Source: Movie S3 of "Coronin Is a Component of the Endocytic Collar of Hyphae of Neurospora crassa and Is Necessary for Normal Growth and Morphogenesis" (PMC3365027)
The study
The authors tag coronin and other actin-associated proteins with fluorescent proteins in living hyphae, and examine a strain lacking the coronin gene (Δcrn-1) for growth, shape, endocytosis and behaviour of the Spitzenkörper (Spk), a vesicle supply center linked to growth at the hyphal tip.

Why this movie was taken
It follows another actin-binding protein in the mutant. The Δcrn-1 strain expresses fimbrin-GFP (green), which marks actin patches; in wild type, earlier work reported these in a collar behind the tip. Red is not explained in the movie caption, but the matching figure uses FM4-64, a membrane dye and endocytic marker that also reveals the Spk. It is a single merged confocal view of a hypha with a side branch, 87 frames. No clock or scale bar is visible; the frame interval is not given for this movie (the methods state 0.5 to 4.5 s for time-lapses generally).

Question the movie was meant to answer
Without coronin, where are the fimbrin patches and the Spk over time, and how do they relate to the shape and growth of the tip?

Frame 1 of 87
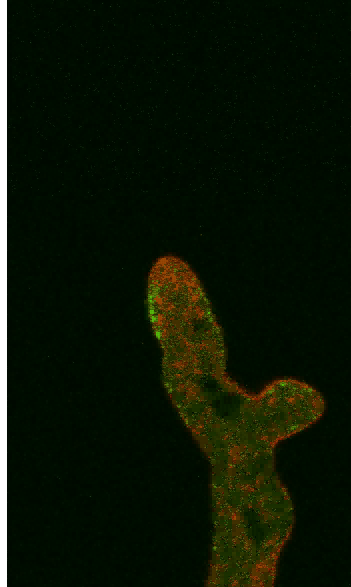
A Neurospora hypha grows by adding membrane and wall at its apex, and in wild type secretory vesicles gather first in the Spitzenkörper, whose position helps set where the tip expands. Behind that site, other work places a collar of actin patches, where fimbrin bundles short branched filaments and endocytosis is thought to recover membrane and proteins delivered in excess by exocytosis. Coronin normally binds this actin and probably helps organise and turn over the patches. This strain lacks it, so the movie tests whether the collar and Spitzenkörper stay in register with the tip.

Already the fimbrin-GFP patches are lopsided: they cluster densely along the subapical cortex on the flank away from the branch, while the opposite flank carries only a few weak ones. The extreme apex is largely free of patches, so some separation of the two zones survives. The membrane label, presumably FM4-64, is enriched in the apical cytoplasm but diffuse, with no clearly compact Spitzenkörper. The short, blunt side branch has a few patches on its flanks, and the parent hypha bulges below it, suggesting that growth was irregular earlier. One frame cannot show which tip is growing; a tilted focal plane could also exaggerate the asymmetry.

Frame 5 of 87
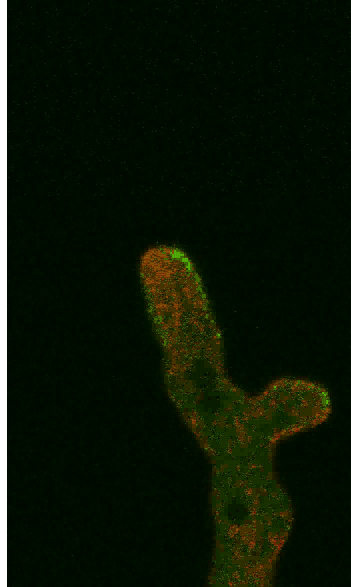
The main tip is still growing, but it slows as fimbrin patches encroach on its growth zone from one side. Patches appear on the branch-facing flank by frame 2 while those on the outer flank thin out, and by frames 4–5 they form a dense crescent reaching over the branch-facing shoulder toward the apex. As the crescent arrives, extension per frame falls to about a third of its frame 1–3 value. The membrane label meanwhile gathers at the opposite corner of the dome, briefly as a compact, Spitzenkörper-like spot, then more diffusely. The dome widens toward that corner, as expected if vesicle delivery has shifted there.

Patches probably disassemble on one side and assemble on the other rather than slide around the cortex, though this sampling cannot follow individuals. The reversal makes a fixed focal tilt an unlikely cause of the earlier asymmetry.

The side branch also lengthens slightly, and its patches move from the flanks onto the extreme tip. That alone need not reflect missing coronin, because young wild-type Neurospora branches pass through an apical cap before forming a collar (PMC12387980). In the main tip, patches evidently still form, but their placement is unstable.

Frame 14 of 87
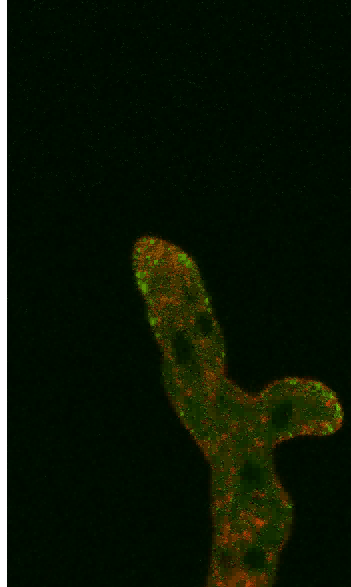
The mutant's main tip loses its patch-free growth zone, then partly rebuilds it. By frame 6 fimbrin patches have spread from the branch-facing crescent across the apex to the outer corner where membrane label had gathered; they are densest at that corner in frame 7 and keep rearranging as a cap over the whole dome to about frame 11. FM4-64 signal sits beneath this cap, briefly as a small off-centre concentration, without a stable Spitzenkörper. The tip barely advances while the cap is being established. Extension resumes around frames 10–12, with the cap still dense, and continues as the apex thins out and patches spread down both flanks, leaving a looser, collar-like arrangement and a dome skewed away from the branch.

The side branch follows a similar sequence: membrane label gathers at one corner opposite the patches, a cap covers its end, then breaks up as the branch lengthens and swells.

Apical patches may recover membrane where vesicles should fuse, working against growth. Alternatively, they may invade once secretion weakens; timing alone cannot separate these. Growth restarting before the cap clears argues against a simple block.

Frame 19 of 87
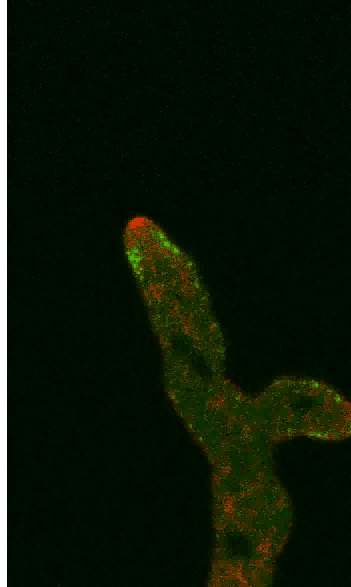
Without coronin, both tips can still assemble a Spitzenkörper and a collar, so the defect looks more like poor maintenance than inability to build them. In the main tip, the last apical fimbrin patches disappear by about frame 17 as FM4-64 signal gathers beneath the apex. The label then condenses into a compact, bright Spitzenkörper-like body by frame 19, with dense patches on both flanks just behind it, resembling the wild-type arrangement.

The tip advances throughout, faster than at any earlier point, and its new growth is narrower than the hypha behind and offset toward the side away from the branch. A concentrated vesicle supply would focus expansion this way. Patches clear before the label is brightest, so apical actin loss may let vesicles accumulate, although renewed secretion could instead displace the patches.

The side branch reorganizes earlier: membrane label concentrates at its end by frame 15, patches become mostly lateral, and it grows out of the field. This resembles the cap-to-collar step of young wild-type branches, which coincides there with a visible Spitzenkörper and faster elongation (PMC12387980), so the branch may be maturing normally on its own schedule rather than cycling like the main tip.

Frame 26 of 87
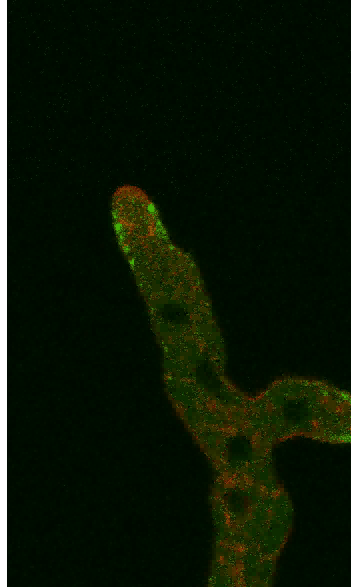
The main tip has entered its most orderly growth phase so far, with the fimbrin collar travelling forward as the tip extends. Through frame 26, patches stay on both flanks and the apex stays clear, while cortex left behind at the branch-facing shoulder loses most of its patches. Patches are probably disassembling at the rear and assembling near the new apex. Balanced flanks accompany a nearly straight, narrow extension, whose step down from the wider, older hypha records the earlier, broader growth in the hypha's outline.

The Spitzenkörper is less steady than the collar. Its FM4-64 signal disperses at frame 20, re-forms by frame 21, shrinks to a small spot at frame 24 and is diffuse by frame 26. Extension survives the first lapse but slows slightly towards the end, so vesicle supply may be weakening. Focus could contribute to this flicker. Because the apex remains patch-free, patch invasion is not required for Spitzenkörper loss, which weakens actin invasion as its sole cause.

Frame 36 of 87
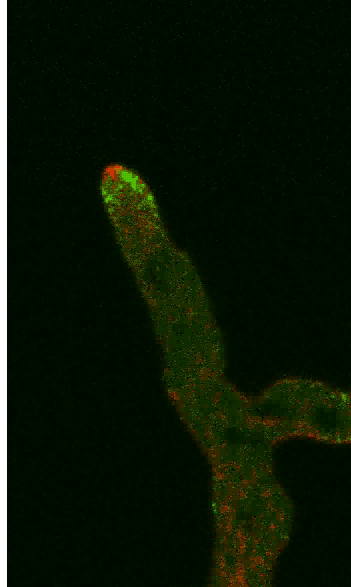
The mutant tip loses its orderly collar and runs through another cycle of Spitzenkörper loss and recovery. FM4-64 signal first refocuses at the apical corner away from the branch (frames 28–29) while the apex is free of patches, although extension is already about a quarter below its frame 19–23 peak. The label then disperses at frame 30, when fimbrin is only starting to build on the branch-facing side of the dome. Patches become dense there by frame 31 and cap the whole apex by frames 32–33, with no visible Spitzenkörper. Extension slows markedly but does not stop, so some secretion probably continues.

The cap opens at the outer corner, and a bright Spitzenkörper occupies that gap by frame 36, beside dense patches on the branch-facing shoulder. Growth picks up modestly and veers toward the Spitzenkörper.

This recurrence supports mutual exclusion between the two zones, perhaps because endocytic actin and vesicle accumulation compete for the apex. Here loss of vesicle focus leads dense apical actin by about a frame. A wild-type hypha in the same study, marked with coronin-GFP and FM4-64, also loses its Spitzenkörper once, and patches then cover its apex. The mutant therefore differs probably in how often the collar slips forward, not in being able to lose it.

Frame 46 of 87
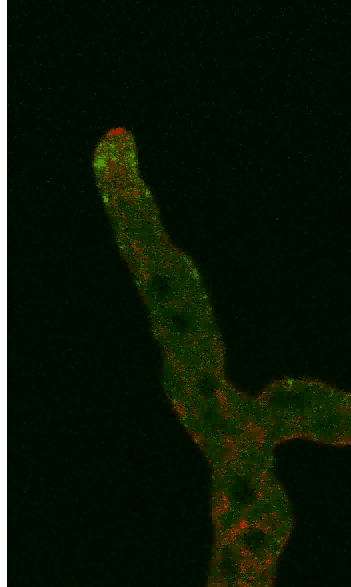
The mutant tip briefly restores a balanced growth site, then loses symmetry and turns back toward the branch-facing side. By frames 38–41, the Spitzenkörper has moved from the outer corner to the centre of the apex, fimbrin patches line both flanks and the tip extends steadily. The branch-facing patches sit further back by frame 41 and have mostly gone by frame 43, while a dense cluster remains on the outer shoulder. Here the Spitzenkörper dims and extension slows slightly.

FM4-64 signal then refocuses at the corner opposite the cluster (frame 44), and growth veers that way. By frame 46 the label is a shallow apical cap and the outer cluster has weakened. The new bend, with a rounded outer shoulder, probably records this shift in vesicle delivery.

No full actin cap forms this time, so Spitzenkörper weakening again does not require one. Lopsided patches may bias where vesicles gather, or a wandering Spitzenkörper may reposition the patches. Coronin would then matter for keeping the collar even all around the tip as well as subapical.

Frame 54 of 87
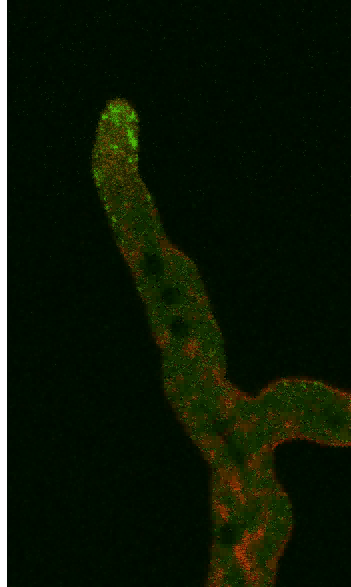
The mutant tip rebuilds a balanced collar and then loses it again, with patches moving onto the apex. Fimbrin patches line both flanks by frame 49, and the shallow apical FM4-64 cap, faint at frame 47, is refocused at frames 49–50. Extension is then steady and nearly straight, so the new segment stays narrow.

The apical label shrinks and dims by frame 51, and extension slows somewhat while the extreme apex is still largely patch-free. Patches advance into the dome by frame 53 and cover the apex by frame 54, with a dense group on the branch-facing flank and no visible Spitzenkörper. In this cycle, weakening vesicle supply seems to come before actin invasion, favouring the idea that patches enter a site secretion no longer holds, though focus drift could also dim the label. Growth has not stopped.

Farther back, dark bodies excluding both labels, probably nuclei, move tipward, consistent with cytoplasm still streaming forward to support growth.

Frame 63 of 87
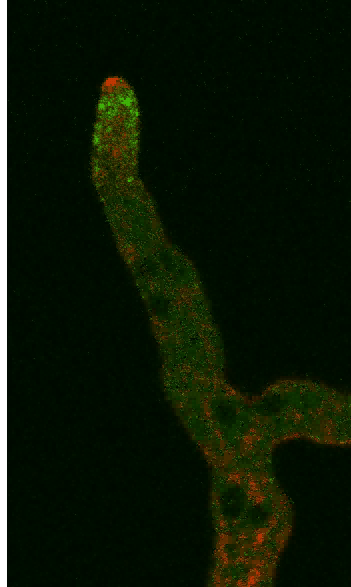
The mutant tip recovers from the actin invasion and re-forms a Spitzenkörper at the extreme apex. Fimbrin patches first scatter through the dome by frame 57 as extension continues, then concentrate into a dense apical cap by frame 59, when extension slows and the Spitzenkörper remains undetectable. At frame 60, FM4-64 signal appears as a thin layer ahead of the still-dense patches. It thickens by frame 61 and becomes a bright Spitzenkörper by frame 63, slightly toward the outer side. The patches by then form a collar-like zone behind it, and extension has sped up.

Here, membrane label returns before the actin behind it disperses. Renewed vesicle delivery may therefore push the endocytic zone back, with the advancing apex leaving some patches behind while others disassemble. Loss of patches from the very apex could still have come first, between samples. Under scattered patches the tip still extends at about two-thirds of its frame 46–50 pace, so apical actin alone does not stop secretion; a dense cap coincides with further slowing.

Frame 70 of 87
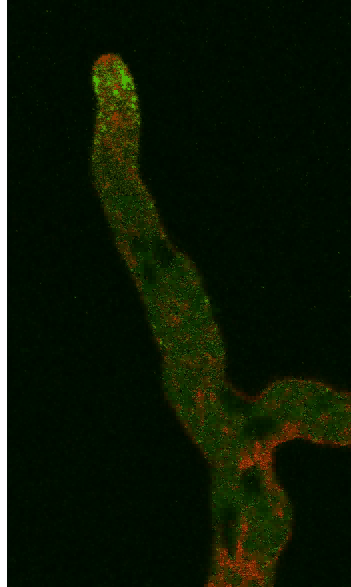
The mutant tip's Spitzenkörper loses focus again, and extension drops by roughly a third as it does so. FM4-64 signal is among its brightest of the whole run through frame 66, with fimbrin patches kept behind it on the flanks. At frame 67 the label disperses as patches climb the branch-facing flank; it partly refocuses on the outer side at frame 68, then is diffuse at frame 69. The tip veers slightly outward, the direction expected if vesicle delivery shifts there. By frame 70 patches are dense on both shoulders beneath a shallow apical layer of membrane label, an incomplete invasion without a dense cap. Slowing therefore begins while the extreme apex is still largely patch-free, so weaker vesicle focus probably contributes to it.

Farther back, FM4-64-labelled endomembranes gather at the inner crook of the junction and stretch into the branch base, alongside a dark, probably nuclear body. The parent hypha is probably supplying cytoplasm to both tips, so competition from the branch could contribute to the unsteady supply, though nothing here tests that.

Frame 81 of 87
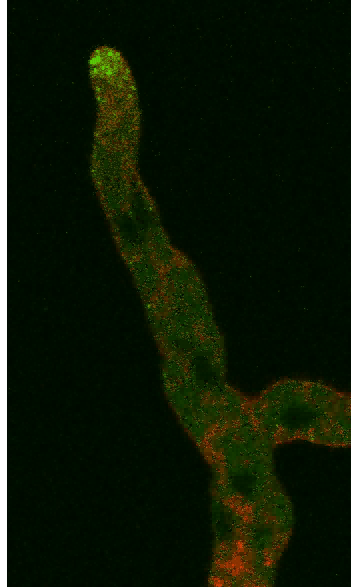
The mutant tip has lost its growth site again, and this time extension nearly stops. The invasion is gradual and one-sided: patches are dense on the branch-facing shoulder by frames 71–72 while a shrinking spot of FM4-64 signal still holds the outer apical corner, and the tip advances ever more slowly. By frame 74 patches cover the apex and no Spitzenkörper is visible; from then to frame 81 the tip moves at less than a tenth of its frame 63–66 rate. Frame 70's incomplete invasion was therefore the start of a full one.

The cap is not static: patches favour the outer flank at frame 79, then crowd the dome again by frame 81, while the flanks farther back keep few. Endocytic actin thus still assembles and turns over, but in the wrong place. The stall fits a dense cap without focused vesicle supply. The Spitzenkörper had been losing focus since frame 67, so weakened supply preceded the full cap, but patches reached the dome before the last label had gone, and either could have driven the final collapse.

Dark, probably nuclear bodies still move tipward and into the branch, and the FM4-64-labelled endomembranes at the junction disperse. Cytoplasmic transport therefore continues, pointing to a local failure at the apex.

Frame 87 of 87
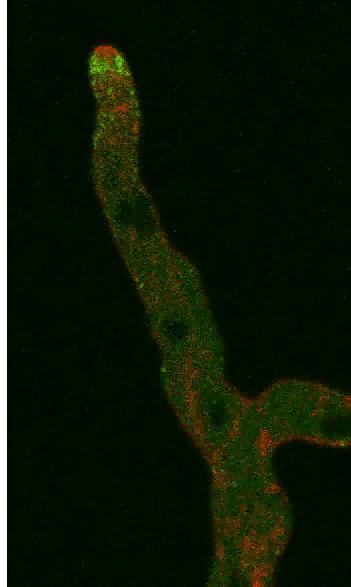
The stalled tip re-forms its growth site and, in the last few frames, may just be starting to creep forward. Fimbrin patches loosen from the dome and spread down the branch-facing flank by frame 83. The outer apical corner loses its patches by frame 85, when FM4-64 signal there is still diffuse and dense patches remain at the apex. The label is a compact spot at that corner by frame 86, and by frame 87 it fills the apex as a broad Spitzenkörper-like cap above a dense patch band. Over these last frames the tip edge advances slightly, at about a fifth of its frame 63–66 rate.

Because the tip barely moves, growing away from old patches cannot explain this clearing. Patches probably disassemble at the apex and assemble behind it. At the outer corner they go before the label condenses, so local actin loss may open the site, or diffuse vesicles already there may displace it.

Probable nuclei still move tipward and into the branch, so bulk transport continues. Across the movie, loss of coronin leaves both zones able to assemble but unable to hold their positions, which probably explains the wavering outline and uneven extension.

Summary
Hyphae extend by fusing secretory vesicles at the apex, supplied through the Spitzenkörper, while actin patches just behind are thought to recover excess membrane by endocytosis. In this Δcrn-1 hypha both zones form but do not hold position. Fimbrin patches begin lopsided (frame 1), switch flanks (frame 5) and cap the apex (frames 6–11). A Spitzenkörper and two-sided collar then appear (frame 19) and accompany straight, narrow extension to frame 26, the fastest of the movie, although the Spitzenkörper flickers. Further caps form around frames 32–34, 54–59 (dense at 58–59) and 74–81, each with no visible Spitzenkörper. Recoveries follow by frames 36, 63 and 86–87, and a lopsided episode without a full cap occurs at frames 42–46. Extension slows as patches approach the apex and nearly stops at frames 74–81, yet continues at a moderate rate under scattered patches. The outline keeps bends and changes in width from these shifts. Coronin probably helps keep patches subapical and evenly spread, leaving the apex free for secretion.

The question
This movie answers the question partly. Fimbrin patches alternate between a subapical collar (frames 19–26, 38–41, 48–50), one-sided clusters (1, 5, 42–46) and apical caps (6–11, 32–34, 54–59, 74–81). The Spitzenkörper, inferred from FM4-64, is central, off-centre, diffuse or undetectable, and usually occupies patch-poor apex. Growth tends to veer toward the membrane label (5, 36, 44) and is straightest with balanced flanks. Extension falls as apical fimbrin rises (correlation about −0.8). Wild-type tips also grow slowly and lack a visible Spitzenkörper while patches form a cap (PMC12387980). Apical label usually weakens a frame or more before dense actin arrives (29–31, 50–54, 66–74), which favours loss of vesicle focus as the earlier step, but cause is not shown. Companion wild-type movies mark patches with coronin-GFP rather than fimbrin. In one, several tips keep a collar throughout. In another, the Spitzenkörper fades, patches cover the apex and growth slows, but the tip recovers and keeps its collar for the rest of that movie. Coronin is thus not needed for the switch itself; its loss probably makes switches more frequent. There is one mutant hypha here, no complemented strain, a single focal plane and no stated frame interval, so neither absolute rates nor coronin's specific role can be established.

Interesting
The two tips share cytoplasm but reorganize on different schedules; the branch's membrane label concentrates by frame 15, before the main tip's compact Spitzenkörper at frame 19. Tip organization may be controlled locally, or the branch may simply be making the cap-to-collar change normal for young branches (PMC12387980). Confidence is moderate, as the branch soon leaves the field. Following both tips in three dimensions in mutant and wild type would test this.

Recovery does not follow one order. At frame 60 membrane label returns as a thin layer ahead of dense patches, whereas at frames 85–86 patches leave the outer corner before label condenses there and the tip only begins to creep. Confidence is moderate for the sequences, low for the cause. Faster imaging with a secretory-vesicle or exocyst marker, plus acute actin inhibition, could order the events.

Dark, probably nuclear bodies keep moving tipward while the tip stalls (frames 74–87), including into the branch. Bulk flow may be diverted to the branch, or motors may move nuclei. Confidence is low. A nuclear marker, flow tracers, microtubule disruption and branch ablation would distinguish these.

